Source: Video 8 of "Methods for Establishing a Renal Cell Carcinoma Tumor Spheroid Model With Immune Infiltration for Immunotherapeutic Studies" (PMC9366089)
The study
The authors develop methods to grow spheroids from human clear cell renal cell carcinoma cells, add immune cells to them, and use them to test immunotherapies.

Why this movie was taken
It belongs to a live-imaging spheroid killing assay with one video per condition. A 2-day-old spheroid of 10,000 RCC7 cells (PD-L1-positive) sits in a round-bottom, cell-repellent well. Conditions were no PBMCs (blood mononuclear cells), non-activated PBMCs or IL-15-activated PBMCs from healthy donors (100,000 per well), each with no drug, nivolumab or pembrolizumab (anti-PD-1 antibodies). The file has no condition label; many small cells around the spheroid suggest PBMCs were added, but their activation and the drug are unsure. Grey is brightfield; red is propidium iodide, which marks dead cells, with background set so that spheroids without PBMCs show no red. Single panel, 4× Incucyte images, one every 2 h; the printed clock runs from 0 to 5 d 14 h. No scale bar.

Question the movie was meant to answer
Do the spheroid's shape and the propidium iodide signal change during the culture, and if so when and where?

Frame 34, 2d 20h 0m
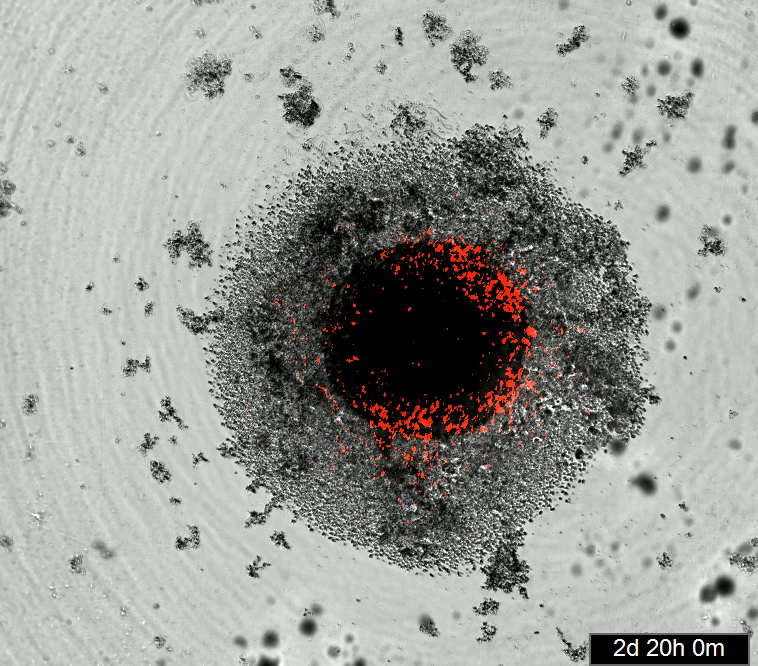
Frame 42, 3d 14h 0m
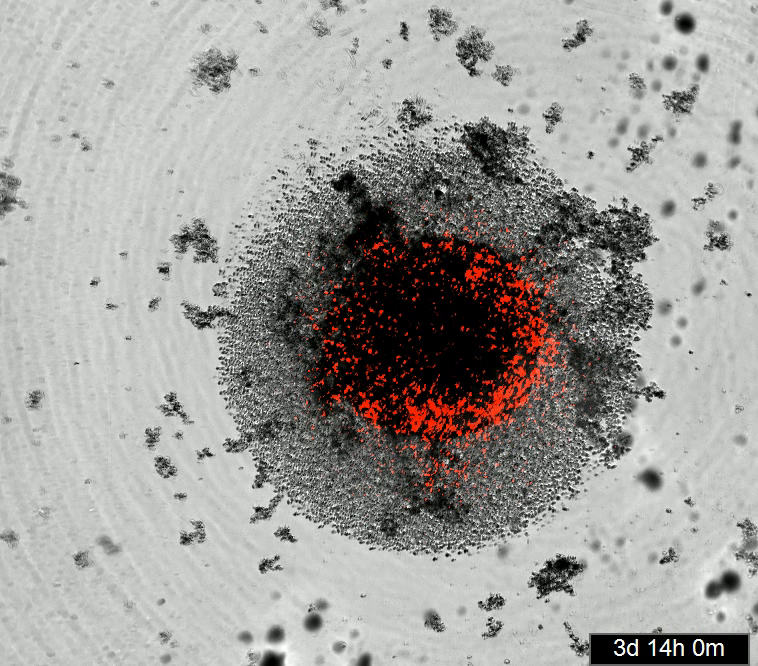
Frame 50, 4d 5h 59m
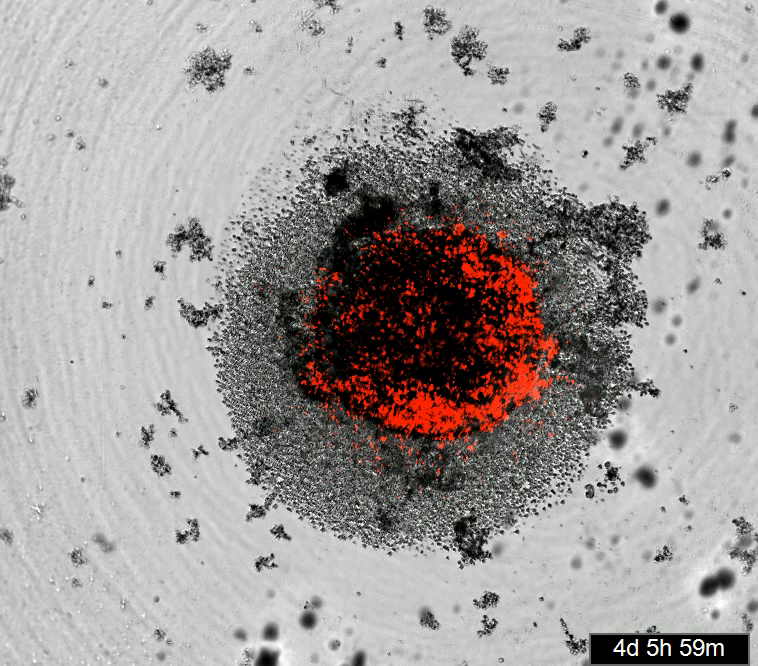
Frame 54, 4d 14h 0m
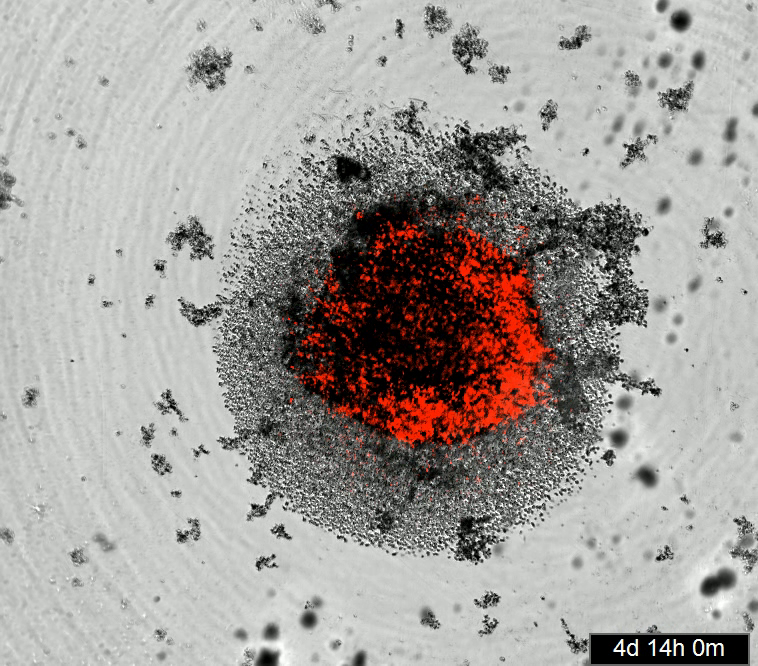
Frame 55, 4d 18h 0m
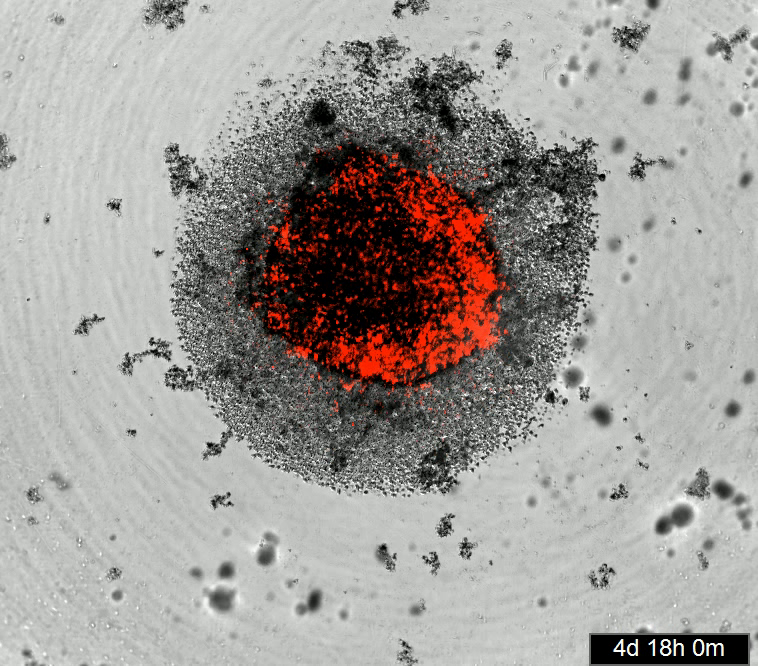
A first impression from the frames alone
Widening of the tumour coincides with a change from clustered rim death to dispersed face death. Seen: before about 3 d most marked cells form rim patches. By 3 d 12 h fine separate spots cover much of the face, and over the same interval the tumour becomes wider and blurred, including toward the side with less death. Inference: loss of outer cohesion may let the mass flatten, exposing more surface to PBMCs, or PBMC entry may swell it. Mechanical loosening could then be a cause of broader killing as well as its result.

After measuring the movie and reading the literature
Tumour widening and face death rise together
In this well the tumour ball widens while dead cells appear across its face on day 4, and widening had begun a day earlier; but in the three other wells that could be measured the face filled with death before the ball widened, so widening is not a needed first step.

Cause cannot be tested in these movies: nothing measures height, and no spheroid was loosened beforehand. What can be tested is order, and it came out against the reader's idea in 3 of 4 wells.

The joint rise in the main movie is real. Between frames 37 and 46 the red share of the face grows tenfold, 0.016 to 0.161, while the rim grows by a quarter. Projected area rises 20.5%, or 14.6% without the sectors where an immune-cell clump fuses to the upper-left edge. Drift does not explain it, and the face rise survives four red cut-offs. The largest inscribed circle grows only 98.0 to 100.6 px, so much of the gain lies at an irregular margin.

Three parts of the description do not hold. Widening starts earlier: area is already up 13.6% at 72 h, when the face is almost clear. The low-death left edge barely moves in the named window, 104 to 105 px, while the right edge moves 104 to 123, although the left had grown somewhat before it. And 'dispersed' is what sparse death looks like anywhere: at matched density, face and rim spots have like size and clumping in both wells tested.

The other movies test the order. Taking 5% widening above the minimum and 5% face red as marks, chosen afterwards, the main movie widens first (about 67 h against 83 h). Video 5, equally slow, shows face death first (about 44 h against 94 h), and so do the fast Videos 6 and 9 (by 6 h against 12 h; 4 h against 14 h). In both fast wells over half the face is red when the ball is smallest. Video 2 could not be measured. The one control opened without PBMCs shrinks over days and stays nearly unstained. Face death before widening is the refuting case the reader named.

The simplest account, inferred, is one continuing attack: death scored first at the rim, later over the face, with breakup and sticking PBMCs broadening the outline. Breakup, flattening, swelling and adhesion cannot be told apart in one low-magnification projection. The green-into-red correction may delay faint central signal. One well, the main movie, still fits loosening first.

The paper reports disruption with cell death and plots staining over time, but not area against rim and face death. The nearest paper opened shows edge-first or centre-first PI patterns in NK-attacked spheroids; immune-driven spheroid destruction is also published. This is an ordinary feature of spheroid killing; the causal idea is not supported.

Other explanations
(A) Loosening or flattening exposes more tumour and so causes face killing (reader's idea): about 10%. For: the order in the main movie (1 of 4 wells); growth in f26-37 was larger in low-death sectors (r = -0.58). Against: reverse order in 3 of 4 wells; in f37-46 left and right face redden equally (0.021/0.011 to 0.158/0.163) although the left edge hardly moved; sector growth then bears no clear relation to rim death (r = -0.29, or +0.17 without clump sectors). Height not measured.

(B) Swelling by PBMC entry as main cause of widening: about 10%; not separable from disaggregation here. For: CD45+ cells are about 5% of dissociated spheroids with non-activated PBMCs and about 26% with IL-15-activated ones at 24 h. Against: no volume data.

(C) PBMCs stuck to the edge as main cause of widening: about 10%, and certainly a part. About 6 of the 20.5 percentage points lie in the clump sectors, and the inscribed circle grows far less than the area. Against as whole cause: the clearer right edge moves 104 to 123 px.

(D) Imaging: red is corrected by subtracting 60% of green, which could hide weak central signal and exaggerate rim-first timing. Against as a full cause: Video 5 has face spots at 6-8 h (0.011-0.019) with rim no higher (0.006-0.013). Raw channels are not available, so this is untested. One 4x projection cannot tell surface from depth.

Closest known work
Nearest: PMC12520373 (opened, passages): NK cells on tumour spheroids, live PI; death starts at the edges in MDA-MB-231 and in the middle in KKU-213A. Same: edge-first PI pattern followed over time. Differs: NK cells, other tumours; the passages read do not order area against face death. What is left as new here is only the order of widening and face death in renal spheroids with PBMCs, and that order is mixed (3 of 4 face first).
PMC9366089 (source, opened): same movies; killing plus disaggregation, no spatial order.
PMC6417026 (opened, passages): allogeneic T/NK cells infiltrate colon spheroids, cause apoptosis and destruction, IL-15 enhances. Differs: volume shrinks at 48 h; no rim/face timing in the passages read.
PMC8197009 (opened, passages): renal carcinoma spheroids with immune cells; primary T cells varied size and shape; no killing sequence in the passages read.
PMC5951939 (opened, passages): Vd2 T cells on colon spheroids with size image analysis; no such order in the passages read.
PMC8748690 (opened, passages): dead volume of CTL-attacked spheroids by 3D confocal; area/face order not in the passages read.

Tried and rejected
Drift as the cause of widening (6 px or less). Red cut-off as the cause of the face rise (four agree). Plain dark-threshold area was unsafe because PBMC clumps merge, so opened mask, sector radii, sector exclusion and inscribed circle were used; the opened mask still keeps part of the upper-left clump. Local widening versus local rim death gave no consistent relation: r = -0.58 (f26-37), -0.29 (f37-46), -0.23 (f37-54). Video 2 area not used (mask unstable). A check printed nothing and was rerun as a check. Frame 66 nearly duplicates frame 65 (mean difference 0.17) and was left out of the readings. An out-of-focus frame (34) in Video 7 was not relied on. Early Video 7 areas (f1) are low because the spheroid is still pale.

